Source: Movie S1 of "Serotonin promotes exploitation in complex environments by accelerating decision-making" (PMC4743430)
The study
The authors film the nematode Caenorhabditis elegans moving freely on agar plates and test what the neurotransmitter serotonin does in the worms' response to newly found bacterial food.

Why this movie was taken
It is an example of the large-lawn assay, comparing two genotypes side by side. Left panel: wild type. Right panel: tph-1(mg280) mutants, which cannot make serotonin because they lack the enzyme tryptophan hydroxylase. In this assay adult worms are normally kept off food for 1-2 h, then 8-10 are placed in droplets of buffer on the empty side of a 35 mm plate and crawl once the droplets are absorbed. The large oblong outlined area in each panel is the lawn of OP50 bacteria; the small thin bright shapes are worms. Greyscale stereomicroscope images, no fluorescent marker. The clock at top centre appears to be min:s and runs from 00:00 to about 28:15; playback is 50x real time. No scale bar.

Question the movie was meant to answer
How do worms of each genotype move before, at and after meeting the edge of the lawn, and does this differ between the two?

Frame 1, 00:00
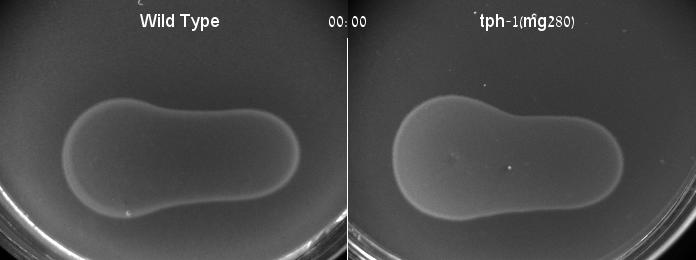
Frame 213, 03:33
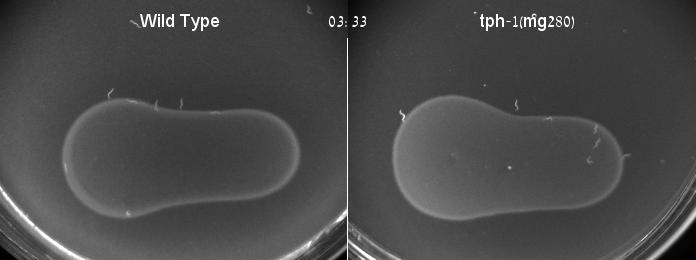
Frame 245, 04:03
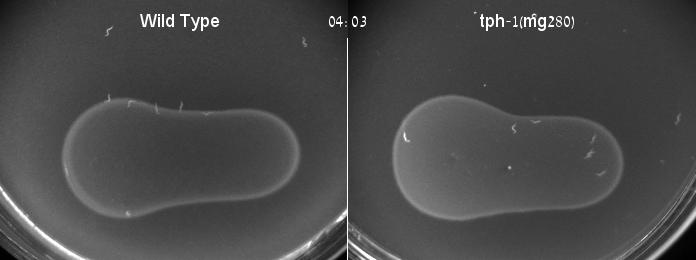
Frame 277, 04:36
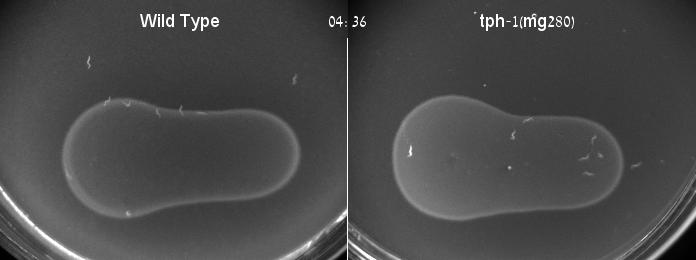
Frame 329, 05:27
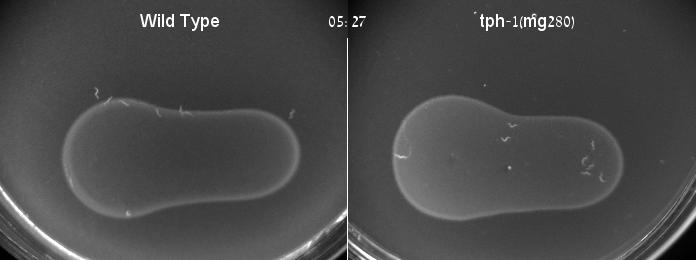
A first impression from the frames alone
Tph-1 worms overshoot the rim before braking, while wild type stops with the front of the body at it. Seen: wild-type worms drop to a small fraction of their pace within about 20 s of touching the rim, and several still straddle it. Mutants cross at close to bare-agar pace, fall to about a third to a half of it in the next 10-20 s, and creep to rest inside over about a minute. Later speeds converge. Inference: serotonin changes the latency and place of the stop more than the final low-speed state, and a slower serotonin-independent brake sets the overshoot distance. This is the contrast the movie was made to show, but the spatial form (a braking distance) is a useful way to measure it.

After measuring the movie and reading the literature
Serotonin-lacking worms overrun the food edge before slowing
In this movie 8 of 8 normal worms began braking within about 2 seconds of the head reaching a bacterial lawn, while 8 of 8 worms that cannot make serotonin kept running for at least 6 seconds and braked inside it, which is the contrast the movie and the paper's figures were made to show.

When a hungry worm finds food, it must stop. In this movie normal worms stop as the head meets the lawn, and worms without serotonin run on. What the movie cannot test is cause: there is one plate per genotype, no rescue and no dopamine mutant. Those tests are in the paper.

I tracked eight worms of each kind. With contact placed just outside the rim, eight of eight wild-type worms begin braking by 2 s, and eight of eight mutants only at 6-13 s. Wild-type speed falls from 1.3 to 0.23 px/s by 4.5 s; mutants hold about 1.7 px/s and reach 0.65 at 13.5 s. At 30 s the median mutant centre is 16 px inside and the wild-type centre 2.5 px outside; a body is about 11 px. The two sets separate completely at 15-90 s. At one minute five of eight wild-type worms are still partly outside and no mutant is.

Some results cut the other way. One wild-type worm took 13.5 s to halve its speed. Two of eight mutants later drift back to near the rim. Mutants approach faster on average and their lawn interior is brighter. Most of all, speeds do not converge in this window: at 90-150 s mutants are still twice as fast. Shared entry points make the p values optimistic.

Rim height and width are similar, and speed-matched worms, three wild type and two mutants, still differ. In the one other movie that can test it, one worm each, wild type stays on a small patch while tph-1 and silenced worms cross it.

The interpretation is largely the authors' own. They report a halt within 3 s, a 14.5 s time constant in tph-1(mg280), rescue, and equal speeds at 20 min, and conclude that serotonin speeds the response rather than setting the final speed. They tested cat-2 and bas-1. A residual brake without serotonin signalling is supported by receptor mutants and a later paper, but stays inferred.

What remains is small: mg280 worms seem to brake after a delay rather than gradually. The paper plots this without describing it in the text I read. The n4622 allele and mod-1 show no obvious plateau, and eight worms cannot say what triggers the brake. The observation is real, it is the movie's stated purpose, and it scores low for novelty.

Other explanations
1. Different lawns: rim height and width similar, but the mutant lawn interior is brighter (17 v 10 grey levels over outside), and brightness is not bacterial thickness. Not excluded by the movie alone; replicates and rescue in the paper make it about 3%.
2. Faster approach by mutants: real (1.64 v 1.29 px/s), may add distance, but speed-matched worms (3 WT, 2 mutants) still differ and the paper's normalised speeds keep the effect. About 3% as main cause.
3. Edge-definition artefact: the depth contrast is complete at three settings; under 1%. It does explain part of WT's apparent pre-contact slowing, though the paper also finds a genuine mild one in WT and not in mg280.
4. Shared entry spot: several mutants enter at the right end, so worms are not independent and p values are optimistic.
5. Residual brake is dopamine: not testable here; bas-1, lacking both amines, still slows gradually, so dopamine cannot be all of it.

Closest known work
PMC4743430 (source, opened) is nearest: same assay, allele, contrast and conclusion, plus rescue and dopamine mutants. Left over: only stopping depth expressed in pixels or body lengths.
PMC13401234 (opened, passages): later assay reporting serotonin-dependent food-entry slowing in food-deprived worms and dopamine-dependent basal slowing; counts body bends, not depth.
PMC9882198 (opened, passages): tph-1 or NSM loss attenuates but does not abolish food slowing; receptor-null worms slow partly.
PMC9898190 (not opened, abstract): non-neuronal serotonin through PAH-1.
PMC12422737 (not opened, abstract): accept-reject patch decisions; no serotonin braking distance in the abstract.

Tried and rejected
Thinner mutant rim (similar). Approach speed as the sole cause. Edge definition (three settings). Spliced or repeated frames (none). Depth or elapsed time as trigger of the mutant brake (unresolved, 8 worms). Whole-movie frame differencing shows more change in mutants for most of the movie, but under-counts WT worms on the bright rim, so it is not used for late speed. Not runnable: rescue, dopamine mutants, replicate plates. Time since transfer is unknown, and the paper leaves out worms arriving within 150 s; the four earliest (WT 0, 4; tph-1 2, 3) might fall there, but the other six of each genotype are just as separate.

